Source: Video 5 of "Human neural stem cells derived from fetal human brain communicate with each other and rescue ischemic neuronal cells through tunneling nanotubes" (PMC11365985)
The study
The authors culture non-immortalized human neural stem cells (hNSCs) derived from fetal brain tissue, as 3D neurospheres or as flat 2D cultures, and ask whether they communicate through tunneling nanotubes (TNTs): long, thin, F-actin-containing membrane bridges between distant cells. They also test hNSCs with neuron-like cells after oxygen-glucose deprivation.

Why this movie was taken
It belongs to the live imaging of hNSCs in 2D culture. Neurospheres were mechanically dissociated and seeded as single cells at low density on Cultrex-coated glass, then filmed at 37 °C and 5% CO2. The supplied caption says only "Video 5"; the text cites Videos 5–7 together for this experiment, which included phase contrast and MitoTracker fluorescence. The frames here are greyscale and look like phase contrast, with no visible fluorescence colour, so the match to the phase-contrast part is inferred. Single panel, no treatment stated. The printed clock runs from 00:00 to 29:45; its units are not given, but probably minutes:seconds (about 15 s per frame). No scale bar.

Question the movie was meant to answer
Do thin connections occur between hNSCs in 2D culture, and how do they behave over time?

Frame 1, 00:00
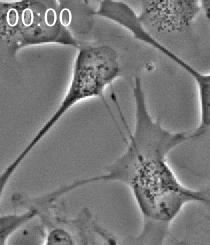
These human neural stem cells, plated as single cells on a thin matrix, have spread and put out processes, and two neighbours are already linked by fine bridges. Each cell crawls and probes with actin-driven lamellae and filopodia, while thicker processes, generally supported by microtubules, carry organelles away from the body. In other cell types, tunneling nanotubes arise when a filopodium-like protrusion reaches another cell, or when touching cells move apart and draw out a tether [PMC13237313]; open ones can pass vesicles or mitochondria. The movie asks whether such links form here, and whether they last, move or carry cargo.

At the start, two thin, straight strands cross the gap from the upper central cell to the broad lamella of the cell below, much finer than the tapering process leaving the upper cell's other side. Their straightness suggests tension. One strand has a phase-dense swelling near the upper cell. The companion MitoTracker recording of this same field shows a bright spot exactly there, so the swelling probably holds mitochondria. Another dense body sits where that strand meets the lower cell's granular cytoplasm; its content is unresolved. The lower cell looks healthy, with organelles packed beside a clear nucleus containing dark nucleoli. Phase contrast cannot show F-actin or an open channel, so these are candidate nanotubes; retraction fibres or filopodia remain possible.

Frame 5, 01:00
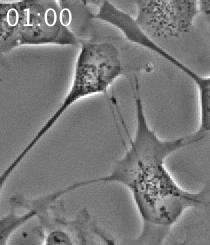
The lower cell is pulling in its lamella while the fine bridges hold. The membrane web between its upward arm and its neighbouring side process draws back, leaving the arm narrower and darker, with a thin fibre still reaching toward the upper cell. Actomyosin contraction and release of matrix adhesions probably drive this, gathering thin cytoplasm into thicker processes.

Both strands persist and stay nearly straight, though the fainter one's upper attachment shifts toward its partner, so its anchor may slide in the membrane. The swelling on the darker strand creeps away from the upper cell, but the dense body at its lower end and the lower cell body shift the same way by a similar small amount. That suggests the strand is being drawn along with the lower cell, rather than cargo travelling inside it. If so, extra membrane may be supplied at the upper end, or that stretch may be elongating. Nothing visibly passes between the cells.

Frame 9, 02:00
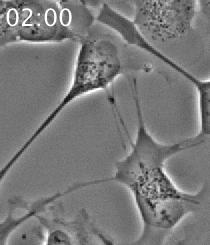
The lower cell keeps contracting, and its upward arm is thinning into another fine tether. Over this minute its cytoplasm drains toward the base, leaving a long filament where a dark, tapered process stood, while the far end stays attached near the thin margin beside the upper cell. The membrane at the root of its left process also draws in, so retraction extends to other processes. Actomyosin tension probably pulls cytoplasm back faster than the tip adhesion releases. The arm's thinning shows how retraction can make a nanotube-like strand, although this one could equally be a retraction fibre on the matrix and need not join two cytoplasms.

The two original strands hold but move closer together near the swelling, where they now seem to meet. Sideways sliding or partial zippering of their membranes is possible, though they may only overlap in projection. The swelling shifts mainly sideways and makes no clear progress toward the lower cell, so cargo transfer remains undemonstrated.

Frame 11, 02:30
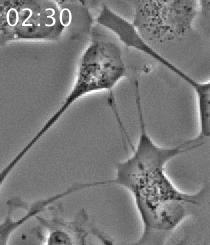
The upper cell has just let go of its neighbour on the far side from the bridges, and both recoil. Their shared corner holds until 02:15. By 02:30 it has opened: the neighbour's edge rounds back and the upper cell's flank swings toward the bridged side, carrying its nucleus and granules along. A shift this abrupt, within about one frame, suggests stored actomyosin tension released when a cell-cell contact or matrix adhesion failed; phase contrast cannot say which.

The candidate nanotubes survive the jolt. Their upper attachment moves with the cell corner, while the swelling stays almost in place, bending the short stretch above it. The strands therefore tolerate pulling, and the swelling may be held by tension from below or by the matrix. The fainter strand is now distinct mainly in its lower part, as a fork from its partner, consistent with further zippering, although overlap remains possible. The lower cell's third tether lengthens as its base recedes. No cargo visibly crosses.

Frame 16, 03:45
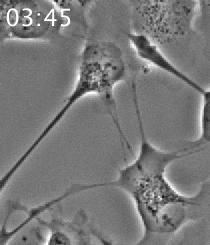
The neighbouring cell's broad process has lost its far anchor and snapped back toward its own body. It stays stretched until 03:30. By 03:45 the flat end has collapsed into a thick, dark, crumpled tip with a fine trailing thread, as expected if prestressed membrane and cortex shorten faster than they can reorganize. Contact or matrix adhesion probably failed, although the trigger is not visible. The bridged cells barely move in response, so little of that tension ran through their links.

The upper cell now spreads a thin lamella around the root of the darker strand, from about 03:15. The mitochondria-bearing swelling draws back toward this cell and into the veil, opposite to delivery to its neighbour. From 02:45 the two strands part again above mid-length, with the swelling now on the other side of its partner, so they seem to cross or stick together only in the middle. The darker strand's lower end narrows: a small bead separates from the lower cell's margin at about 03:00 and shifts toward the upper cell, and any stretch beyond it is lost in the phase halo. It may be thinning rather than detaching. The fainter strand still reaches toward the margin. The lower cell's third tether persists and lengthens slightly as its base recedes.

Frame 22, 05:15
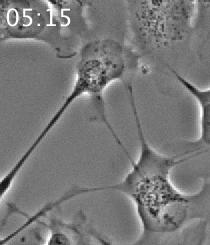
The two bridged cells are now joined by a single taut thread, because the fainter strand has let go of the lower cell. It still reaches toward that margin at 03:45; by 04:15 it has shortened to a beaded stub, and by 04:45 it has merged with its partner, as expected of a released membrane tube being drawn in. The surviving strand keeps a fine stretch below its bead throughout and by 05:00 runs visibly onto the lower cell, while the bead shifts steadily toward the upper cell. The mitochondria-bearing swelling stays at the upper root. In the companion MitoTracker recording a faint spot also enters the base of the third tether from 04:30 and is slipping back by 05:15, so organelles can probe a tether without crossing it.

The neighbour's failed process keeps shortening, fastest between 04:00 and 04:30, rounding into a dense club. It then slows and sharpens to a point with a fine thread trailing toward its former anchor. Contraction probably meets resistance from residual adhesions, leaving a retraction fibre that looks nanotube-like.

Meanwhile a lamella has spread between the upper cell and its other neighbour, and its edge curls into a ruffle by 05:15, probably through actin polymerization.

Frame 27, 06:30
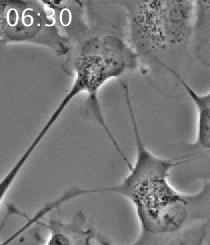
A mitochondrial signal leaves the lower cell and moves onto the bridge. In the companion MitoTracker recording of this field, a spot detaches from the edge of the lower cell's bright mass at about 05:45, at the bridge's foot, and by 06:15 lies a short way out along the taut thread, where it pauses. Phase contrast shows only a faint density there. Motor transport or membrane drawn outward could move it, and a short excursion is not yet delivery. At the other end, the first swelling stays beside the upper cell. From about 06:00 the thread itself is visible only to the lower margin, so contact is plausible but fusion unproven.

The upper cell meanwhile makes short-lived ruffles. The one toward its other neighbour folds inward, condenses into a dark wedge by 06:00 and breaks up by 06:30, as a faint new veil appears on the flank below. Another curls beside the bridge's root at 06:15 and is gone one frame later. Rapid actin assembly with weak adhesion probably lifts these edges back, so this cell keeps exploring even while tethered.

The neighbour's club has thinned into a longer fine thread, probably as cytoplasm drains back while the tip stays held, though renewed extension is possible.

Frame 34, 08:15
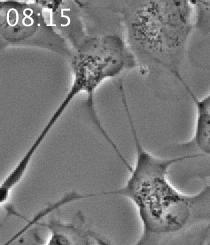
The upper cell draws the first swelling into its body, while its thick process bulges in pulses beside a bridge that holds. Between 06:30 and 07:00 the swelling's density and its MitoTracker spot, seen in the companion recording, slide together into the cell's organelle mass, so mitochondria on the strand re-enter or join this cell; which cell they came from is unknown. The second mitochondrial spot stays parked on the lower part of the bridge.

In the thick process, the dark thickening lengthens toward the cell body by 07:30, rounds into a dense bulge with a strong halo at 07:45, evens out, then bulges again by 08:15. The MitoTracker signal stays mainly in the shaft, so the bulges look like cytoplasm or folded membrane rather than packets of mitochondria. Pulsed contraction is probable, though cytoplasm entering from farther out could look similar.

A small veil flares beside the bridge's root around 07:30 and folds away. Elsewhere, the lower cell's left process drains to a thread near its base, and two strands on its other side become one, consistent with zippering. Its third tether swings slightly toward the upper cell, with no clear contact. The neighbour's club has thinned further with its base shrinking, which favours cytoplasm draining back over renewed extension.

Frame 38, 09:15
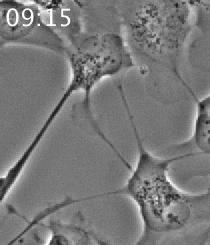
The upper cell is extending a thin lamella from the root of its bridge, so this link behaves as part of an active protrusion rather than a passive leftover strand. From 08:30 a faint veil fans out on the side facing the thick process, and by 09:15 its edge has darkened into an arc, probably where actin-driven membrane is lifting into a ruffle. The bridge's upper half broadens and bows with it. Its thinner lower half still reaches the lower cell's margin, and its last stretch thickens into a small dark knob from 08:45. The mitochondrial spot in the companion recording stays parked on this lower part, so there is no onward transport in this minute.

The thick process stays straight as it bulges on one side at 08:45, smooths by 09:00, then bulges on the other side by 09:15. The side bulges carry little MitoTracker signal, and such quick reversals fit bleb-like pulses or brief ruffles better than organelle packets. The lower cell's left thread straightens and lengthens, as expected under tension. A tiny bead on the third tether at 09:15 shows no MitoTracker signal; it could be a vesicle or a membrane bulge, but its movement is not established.

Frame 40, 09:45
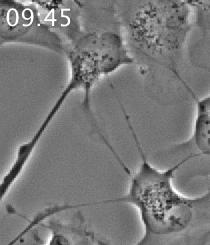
The lower cell is contracting again, pulling its upper margin away from a mitochondrion on the bridge and stretching its other attachments. Its organelle-free upper cytoplasm shortens mainly by 09:30, drawing the roots of the third tether, left thread and opposite side arm toward the cell body, as expected from actomyosin tension against anchored tips. The bridge does not follow equally: by 09:45 its lower end shows a small dark knob that coincides with the mitochondrial spot in the companion MitoTracker recording, now exposed beyond the margin. Only a very faint line spans the bright gap to the lower cell's corner, and the halo hides whether it is continuous. Mitochondria thus sit in the link partly because the cell retreats from them.

The upper cell's veil dissolves by 09:45, leaving a straighter, thinner bridge, so that protrusion was transient. The third tether swings closer to the upper cell, without clear contact. Its bead, which carries no MitoTracker signal, shifts toward that cell by 09:30, then back, in step with the faint tip, which suggests the tether itself is moving, not cargo running along it. The thick process smooths, then bulges nearer the cell body, consistent with pulses, possibly a travelling one.

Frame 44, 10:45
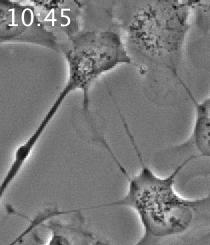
The mitochondrion-bearing knob now creeps away from the lower cell along a bridge that is plainly attached: a fine thread runs from the knob onto the lower cell's corner. The movement is partly sideways and partly toward the upper cell. It could be motor transport or membrane drawn along a held strand, and it has not reached either cell body. From about 10:15 the upper cell spreads another faint veil around the bridge's upper half, so actin-driven exploration resumes while the link holds.

The lower cell keeps contracting, drawing back the root of its third tether. That tether's main bead holds nearly still until 10:30, then slips toward the lower cell by 10:45. It follows the receding root, away from the upper cell, so membrane pulled with the cell explains it better than delivery.

In the thick process, the bulge moves outward, reappears on the opposite flank, enlarges by 10:30, then becomes a compact, dense knot nearer the cell body as the distal stretch thins. Pulsed cortical contraction probably shifts cytoplasm both ways, although at these intervals I cannot tell one travelling swelling from several brief ones.

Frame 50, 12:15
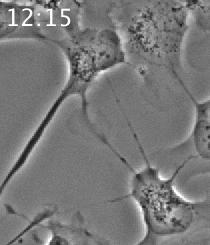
The lower cell's long left-hand link has given way mechanically, and both sides are drawing back. The thread is taut until 11:30. By 11:45 the tapered process it had met starts to recoil, and by 12:00 it ends bluntly and thicker; on the lower cell's side a darker stub remains by 12:15, with only a barely visible filament beyond it. Probably a contact failed or the thread tore, leaving a fine trailing membrane. The separated process, which holds mitochondria in the companion MitoTracker recording, could be a third cell's or this cell's own severed tip.

Freed on that side, the lower cell's left margin rounds in and its bridge-bearing corner shifts toward the upper cell, consistent with tension from the remaining links. The bridge holds while the upper cell's veil around it fades. Its mitochondrion-bearing knob moves with the corner but also gains on it, so the thread between them lengthens slightly: part of the motion is carried by the strand, part is progress toward the upper cell. The third tether becomes visible closer to the upper cell and shows several beads, without MitoTracker signal and with no clear transport. The thick process keeps pulsing.

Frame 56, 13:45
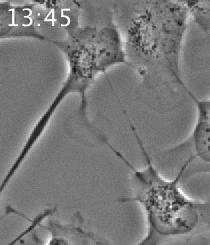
A mitochondrion travels along the bridge toward the upper cell while the lower cell body pulls away from its upper and left margins. The bridge's knob and its MitoTracker spot, seen in the companion recording, advance together while the anchoring corner stays almost still. A smaller bead nearer the lower cell follows at about the same pace, so the strand's contents or membrane may be moving together; motor transport is also possible. Neither has reached the upper cell body.

The lower cell's granules and nucleus shift away from its margins. Cytoplasm behind the bridge-bearing corner stretches into a dark ridge and the left margin thins to a pale veil, as expected when actomyosin contraction works against held attachments.

On the third tether the beads converge: the main bead steps toward the upper cell, mainly by 12:45, then stalls, while a smaller, higher one drifts steadily toward the lower cell. They carry no MitoTracker signal, and sliding membrane bulges or vesicles could explain them. This tether now seems to run to the upper cell's margin, making it a possible second link, although the halo obscures contact.

The left stub gathers into a terminal bulb by 13:00, probably retracting membrane, as the filament beyond it fades. Meanwhile, the upper cell's veil spreads again around the bridge, and its thick process keeps pulsing.

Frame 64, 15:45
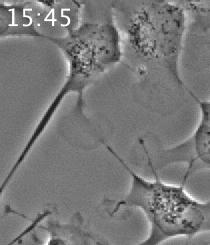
The lower cell's third tether has lost its hold near the upper cell, while the original bridge keeps carrying a mitochondrion. The tether still reaches that margin at 14:00. By 14:15 its fine upper part has gone, and by 14:30 the rest looks thicker, kinked and beaded, as expected when a taut membrane tube goes slack. It then shortens slowly into a single terminal knob, probably by membrane gathering and actomyosin retraction. The upper end may have been anchored to the upper cell or to matrix beside it. The tether's beads, without MitoTracker signal, delivered nothing visible. From about 15:00 a thin veil begins to fan around it.

On the bridge, the knob moves on toward the upper cell with its MitoTracker spot, then blends into a smoother, darker stretch near the edge of that cell's veil. A smaller bead keeps following. Transport or membrane flow both fit, and entry into the cell is unproven.

The lower cell's left stub has switched from retraction to protrusion, fanning out by 14:30 and then curling repeatedly into dark folds, probably actin ruffles on weak adhesions. The thick process keeps pulsing.

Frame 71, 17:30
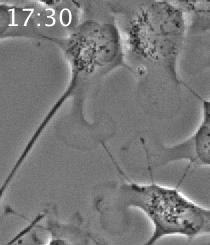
The mitochondrion that crossed the bridge reaches the upper cell's veil, as the lower cell switches from contracting to spreading on its left side. The bridge's darker stretch fades at the veil's edge, but the companion MitoTracker recording shows its spot continuing there by 17:30. Whether it lies inside the upper cell's cytoplasm, or in a strand of the lower cell's membrane beneath or over the veil, cannot be told. A new small bead leaves the lower margin at about 16:15 and also moves up the bridge, so flow toward the upper cell continues.

The lower cell's dark ruffles break up by 16:30 and a broad, thin sheet takes their place, leaving only a small fold at 17:30. As the bright halo along the left margin fades, the sheet extends toward the bridge-bearing corner. Probably the lamella has gained enough new adhesion to lie flat instead of curling back. The dark ridge behind the corner meanwhile shortens into a compact body.

The upper cell's veil persists and its stalk flattens, as this cell also spreads around its link. The third tether's knob stays put, so its retraction has paused, while the veil around it widens; faint MitoTracker signal links that veil to the right-hand neighbour. The thick process smooths into a thinner, gently bowed shaft, and its pulsing quiets.

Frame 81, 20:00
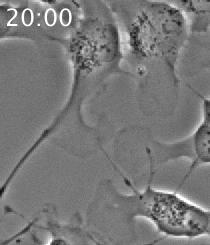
A second mitochondrial signal from the lower cell is now on its bridge, moving outward, while the first settles in the upper cell's veil. The compact body behind the anchoring corner stretches toward the bridge from 18:00 and divides by 18:45, leaving a small dot at the margin and a larger swelling on the strand. In the companion MitoTracker recording a rod of signal extends along the strand beside this swelling, so mitochondria leave with it. That outward step is brief; afterwards the swelling nearly stalls while the margin retreats, exposing more bridge, so some of the separation is retraction rather than transport. The first spot advances to the junction of bridge and veil by 18:45 and then stays there.

The lower cell's left sheet ruffles at 18:15 then flattens and spreads, while its rear process thins to a faint trace, consistent with polarizing leftward. The third tether's retraction resumes, mainly by 19:15, even as the right-hand neighbour's lamella spreads around its knob.

The upper cell's thick process pales near the body and kinks at a new spindle-shaped bulge, probably pulled sideways by the spreading lamella.

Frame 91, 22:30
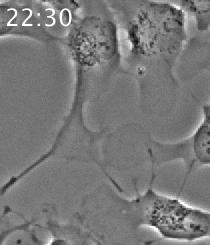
The original bridge has lost its hold on the lower cell's anchoring dot, though it has not recoiled. The swelling and the dot stay joined through 20:30. From 20:45 the strand's lower end slides steadily away from the dot, and by 21:15 it lies to one side, at or just short of the edge of the lower cell's spreading left sheet, where it remains at 22:30. The anchor may have slipped along the membrane, or broken so the end now rests on matrix or the sheet; the phase halo hides which. The swelling draws out into a slender rod that still carries the second MitoTracker signal in the companion recording. That signal is thus left on the link, drifting with it, rather than returned to the lower cell. The first spot stays in the upper cell's veil.

The dot stays with the lower cell, and a short, faint spike stands above it from 20:45, perhaps a new filopodium or a strand remnant.

The upper cell's thick process bends sharply where its web pulls on it, and the web's edge curves taut toward the bridge root. The third tether holds, and the link to the right-hand neighbour lengthens slightly as the lower cell body recedes.

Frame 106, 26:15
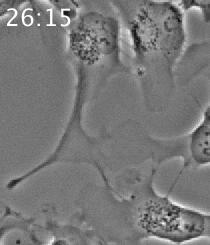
The lower cell has turned back toward its partner, refilling with lamella the gap it had opened by contracting. The spike above its anchoring dot widens from 23:45, and by 25:00 a thin sheet joins it to the third tether. A dark fold curls up inside at 25:30 and has mostly flattened by 26:15. This probably reflects branched actin growth using the spike and tether as ribs, so the spike behaves more like a new protrusion than a strand remnant. The tether's knob pales from 23:45, perhaps because gathered membrane spreads back out.

The bridge's rod also thins as its density and the second MitoTracker spot, seen in the companion recording, move together nearer the upper cell, through transport or membrane flow. Mitochondria from the lower cell are thus approaching the upper cell's lamella a second time. A fine lower end reaches the lower cell's left sheet beside the dot, so contact has probably slipped there rather than ended; fusion remains unproven.

The upper cell's thick process now ends visibly in a dense club and its bend eases, consistent with tip release and retraction. The link to the right-hand neighbour holds.

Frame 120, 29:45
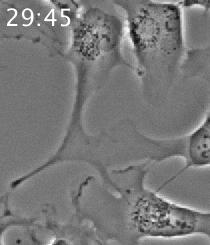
The cells are closing the gap by spreading, so the link ends the movie still in place but shorter and partly absorbed into lamella. The lower cell's sheet engulfs its former third tether, and its leading edge folds at 26:45, flattens, then folds again from 29:15. Its left sheet throws up a long, wavy ruffle from 28:45. Actin assembly probably outpaces adhesion at both fronts, while the organelle-rich body shifts left behind them. The right-hand neighbour's lamella fills the space between them and the upper cell's web.

The bridge's dense rod fades and its upper part widens into a pale, flat process, probably as membrane and cytoplasm spread. From about 27:30 a fine line continues past the margin toward the lower cell's granules, beside the dot. Overlap now looks likelier than mere edge contact, though a fold or actin bundle is possible and fusion remains unproven. The right-hand link holds as its lower anchor moves left with the cell.

Thin links here persist for much of the recording, slip, and are remodelled by both cells. The companion MitoTracker recording still shows the two mitochondrial signals that left the lower cell: one within the area of the upper cell's web, the other on the widened bridge. Mitochondria therefore travelled along the link, but their entry into the upper cell's cytoplasm was not shown.

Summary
Human neural stem cells stay linked through a balance of actin-driven protrusion, contraction and adhesion; this mechanism is inferred from shape, since phase contrast shows no actin or myosin. At 00:00 two fine strands join the upper and lower cells. The fainter one lets go and is reeled in by 04:45, leaving one taut bridge. Meanwhile the lower cell contracts, and its upward arm thins into a third tether. A neighbour's process snaps back at 03:45, leaving the bridge intact. In the companion MitoTracker recording of this field, a mitochondrial signal leaves the lower cell at about 05:45, pauses on the bridge, then moves along it into the upper cell's veil by about 18:45; a second follows from 18:00. The lower cell's left link gives way at 11:30–12:00, and its third tether goes slack by 14:15. From about 16:30 the lower cell spreads on its left, while the upper cell broadens the root of its bridge. The bridge's lower end slides off its anchoring dot between 20:45 and 21:15, then reaches the spreading sheet nearby. By 29:45 lamellae of both cells and of the right-hand neighbour have largely filled the gap, and the bridge is a shorter, wider process overlapping the lower cell's margin.

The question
The movie answers much of it. Thin connections do occur between these cells: two strands at 00:00 and a single thread by 04:45, with a connection still present at 29:45, although its lower contact was sometimes ambiguous (09:45, 21:15). They are dynamic: they cross, their anchors shift, and they thin, detach or widen as the cells contract and spread. The third tether shows one forming by retraction (00:00–05:15) and losing its far hold (14:00–14:15). The bridge carries mitochondria from the lower cell toward the upper one, and an earlier swelling with MitoTracker signal is drawn into the upper cell by 07:00, its origin unknown. The two later signals end in or beside the upper cell's lamella, so entry into its cytoplasm is not proven. Neither channel shows F-actin, open ends or clearance from the matrix, so calling these links tunneling nanotubes is plausible but unproven.

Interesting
Mitochondria on the bridge may be carried by the strand as much as by motors. The first one advances mainly from 10:45 to 18:45, and a smaller bead follows at about the same pace (12:15–16:15), while the lower cell's retreat also exposes more strand. In B-lymphoma nanotubes, mitochondria move with frequent stops and depend on kinesin and myosin VI [PMC11011538]. I am confident of the movement, less so of its cause. Labelling membrane and mitochondria together, with motor inhibitors, would separate the two; two-colour cells would show whether mitochondria enter the partner.

Bridge-like threads arise when broad processes drain (third tether, 00:00–05:15; neighbour's process, 03:45–09:45). Some apparent nanotubes may therefore be retraction fibres. The third tether's later beads carried no MitoTracker signal, although one spot briefly entered its base at 04:30–05:15. Membrane and F-actin labels with 3D imaging would show whether threads lie on the matrix, and dye exchange would test continuity.

The upper cell's thick process bulges on alternating sides, mainly 07:30–15:45, then smooths by 17:30. MitoTracker signal stays in the shaft, which argues against packets of mitochondria and favours cortical pulses or brief ruffles. The bulging is clear, its cause uncertain. Faster imaging of myosin and actin, with myosin inhibition, would separate these.

